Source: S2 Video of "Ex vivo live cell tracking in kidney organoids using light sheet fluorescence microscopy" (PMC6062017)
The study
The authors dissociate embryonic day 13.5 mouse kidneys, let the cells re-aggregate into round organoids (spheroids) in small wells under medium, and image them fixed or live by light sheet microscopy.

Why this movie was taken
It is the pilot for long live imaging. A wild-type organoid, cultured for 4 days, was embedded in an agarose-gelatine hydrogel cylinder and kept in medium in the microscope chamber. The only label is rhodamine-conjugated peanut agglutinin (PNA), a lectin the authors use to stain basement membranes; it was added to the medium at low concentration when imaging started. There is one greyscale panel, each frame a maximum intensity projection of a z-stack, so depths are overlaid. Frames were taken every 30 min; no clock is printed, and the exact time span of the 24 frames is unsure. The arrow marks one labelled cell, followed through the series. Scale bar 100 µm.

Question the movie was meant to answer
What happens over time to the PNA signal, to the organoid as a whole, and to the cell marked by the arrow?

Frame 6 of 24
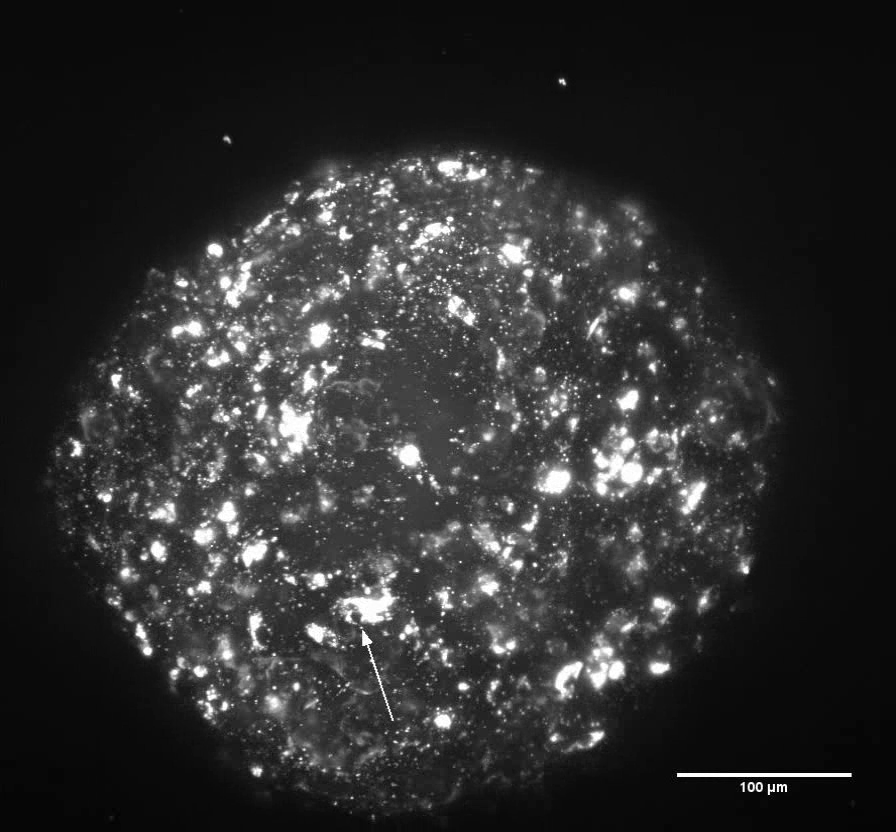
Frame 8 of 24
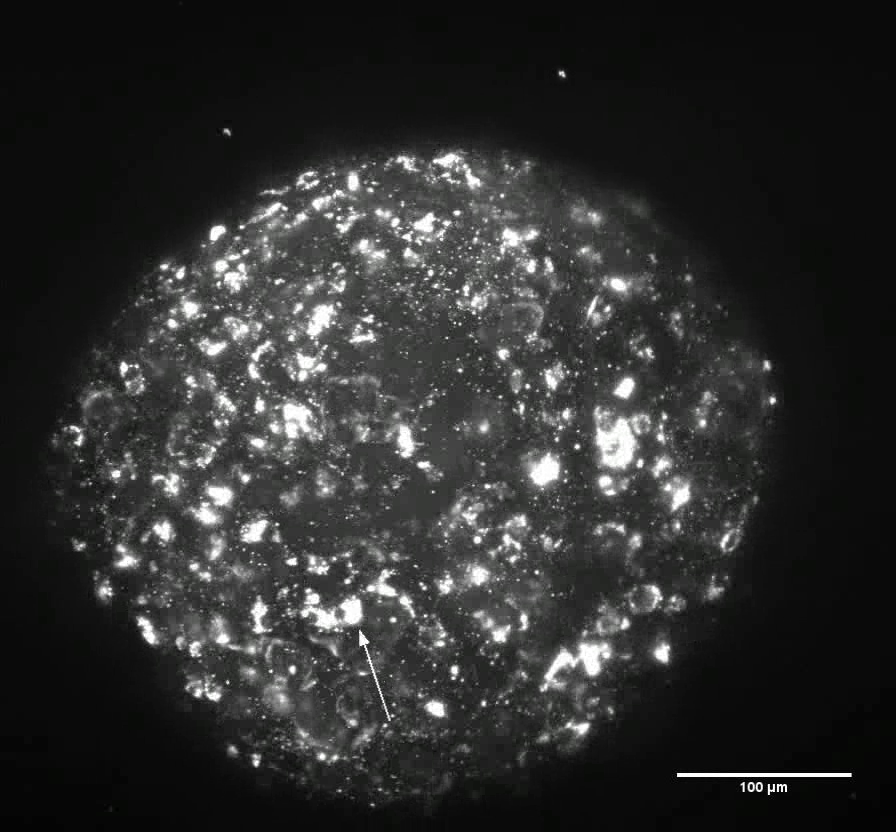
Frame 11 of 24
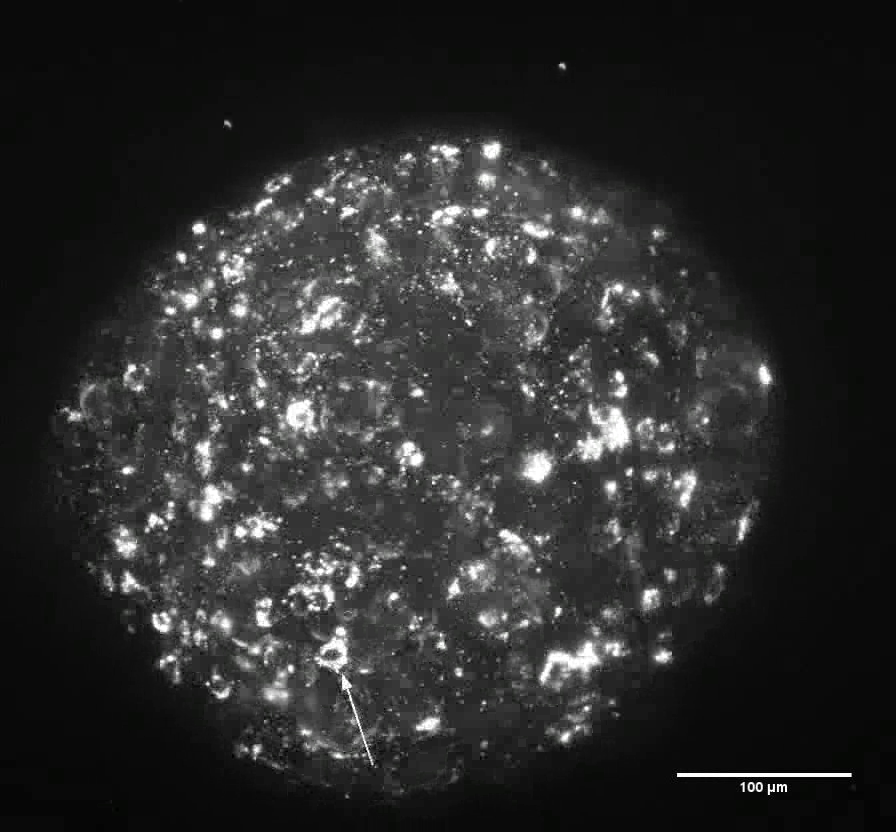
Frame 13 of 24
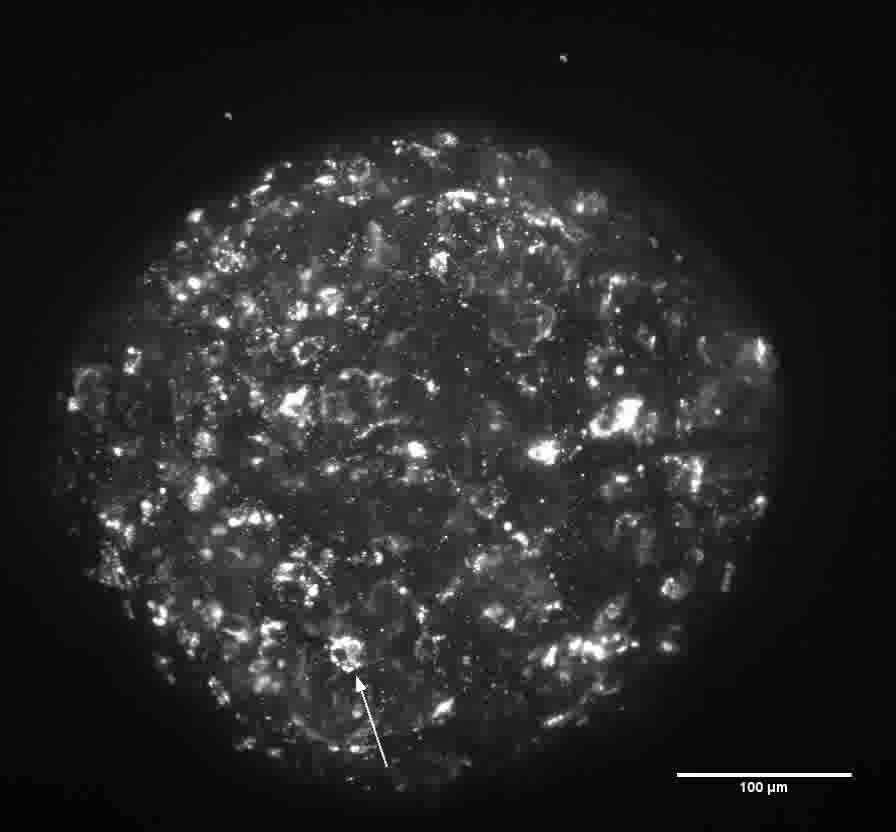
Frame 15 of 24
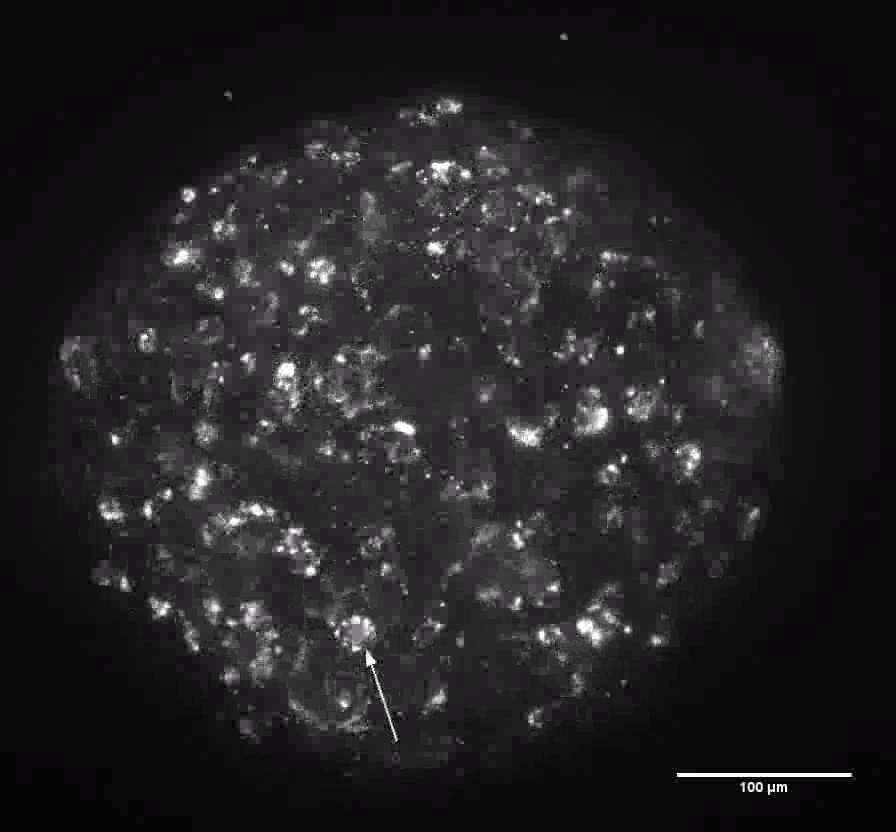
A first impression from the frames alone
The late outlines may have two origins: one has a faint precursor hours earlier, others have none visible. Seen: a faint, multicellular-sized curved outline lies left of centre from about frames 6–9, persists through frames 13–15, and lies close to where the bright body appears at frames 16–17. The arrowed outline and its neighbouring ring have no clear precursor in frame 15. Inference: the first is probably a pre-existing structure that bound more PNA, which argues against ballooning there. The others could be newly exposed structures, swollen cells, or structures newly brought into the imaged depth. Treating all outlines as one event may hide two processes.

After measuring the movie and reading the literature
Late outlines do not split into two kinds
The bright rounded structures that appear late in this kidney organoid movie do not clearly fall into two kinds: all five that we checked have faint curved lines at or near their places earlier, some visible only in the paper's sharper images, although a flattened movie cannot prove that these are the same objects or say why one of them brightened so suddenly.

The question was whether the PNA-outlined bodies late in this movie arise in two ways: one from a structure visible hours before, others from nothing. The decisive test, depth, cannot be run: only flattened projections exist.

By eye, an earlier arc lies at or near all five bodies examined, four in the movie and the arrowed one only in the paper's sharper S7 Fig. Automatic tests are much less generous: before frame 16 they recover the lower body clearly, the neighbouring ring weakly, and three of five not convincingly. They also miss arcs plain to the eye, so a miss does not show absence.

The first reader's contrast fails in both directions. The centre body, said to have a forerunner, does have a thin rim in place from frames 5-6, but its later shape is not recovered before frame 16, and raw contrast there may come from a neighbouring bright cluster. The ring, said to have none, matches its later shape in frame 15 (p=0.028) and frame 14 (p=0.007); a log rim detector gives p=0.08 at nearly the same offsets, and raw contrast is not significant (p=0.12, 0.21). The paper's 7.0 h panel shows a clear arc about 32 µm left of the arrowed cell, where the ring's right rim is at 8.5 h, and faint arcs around the arrowed cell.

Visibility explains at least part of the impression. Saturated cells overlie the arrowed outline, and compression worsens to a peak at frame 16 (block ratio 1.17 to 3.34).

What made the bodies brighten is untested. The authors describe gradual dye entry, with structures recognisable from 4 h, and in pre-stained movie S3 at least three of ten rings go from arc to ring. But slow entry alone does not fit the ring: its rim contrast is flat at 20-39 grey levels through frame 15, then 70, 111 and 120 in the next three frames. The sample drifts fastest over frames 14-17, up to about 12 µm per frame, and a gel particle dims and broadens. A change in imaged depth may therefore contribute.

My reading is that these five bodies mostly existed before they became bright (about 72%). Internal partitions within 34 µm outlines argue against single ballooned cells. The nearest known result is the source paper itself, whose figure holds the early arcs. What is left as new is a technical note on one ring's sudden onset during drift.

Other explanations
1. Drift or refocus brought bodies into the imaged stack: about 50% that it contributes to the abrupt onset (not exclusive of the above). For: ring contrast steps up at frames 15-17 with the fastest drift; a gel particle's peak falls 142 to 103 at frames 13-14 and its width grows from 1.9 to 2.7 px by frame 18. Against: arcs were seen earlier; particle dimming may be bleaching or exposure; axial drift is not measurable.
2. Two real origins, old versus new or swollen: about 12%. For: the arrowed outline has no measurable precursor in the movie; the ring steps up sharply. Against: the 7.0 h panel has arcs at both, and the centre body, the supposed 'old' one, is not better supported by shape than the ring.
3. Ballooned or dying cells: about 8%. Against: outlines about 34 µm wide with internal partitions at 8.5 and 10 h, which look multicellular. No nuclear or viability label.
4. Centre arc is a different overlying structure: about 25% for that body (shape mismatch; bright-cluster contamination).
5. Outlines made by compression: rejected, they are sharp in the figure.

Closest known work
Nearest: PMC6062017 (source, opened). Same organoid; reports gradual dye entry and structures becoming recognisable from 4 h, and its S7 Fig contains the early arcs. Left as new: only the body-by-body back-trace and the note that the ring's onset coincides with drift, a technical point.
PMC5358112 (opened, passages only): time-lapse of kidney organoids forming renal vesicles and later nephron bodies; no lectin passage returned, so it does not test stain delay.
PMC4299504 (opened, passages only): time-lapse of cultured kidney ducts; no peanut lectin passage returned.
Six searches found no paper on this specific question.

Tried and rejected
Backward template match, log rim detector (a first version, a check, returned nothing) and raw rim contrast. All miss arcs plain to the eye (upper right; template and log rim also miss the centre), so a miss does not prove absence. My own first explanation, steady dye uptake alone, was rejected by the flat-then-step ring contrast. Splice at frames 15-16: registered correlation 0.43 (14-15) and 0.49 (15-16), no lower than 0.37 at 3-4, so drift suffices. Literature searches were unhelpful.

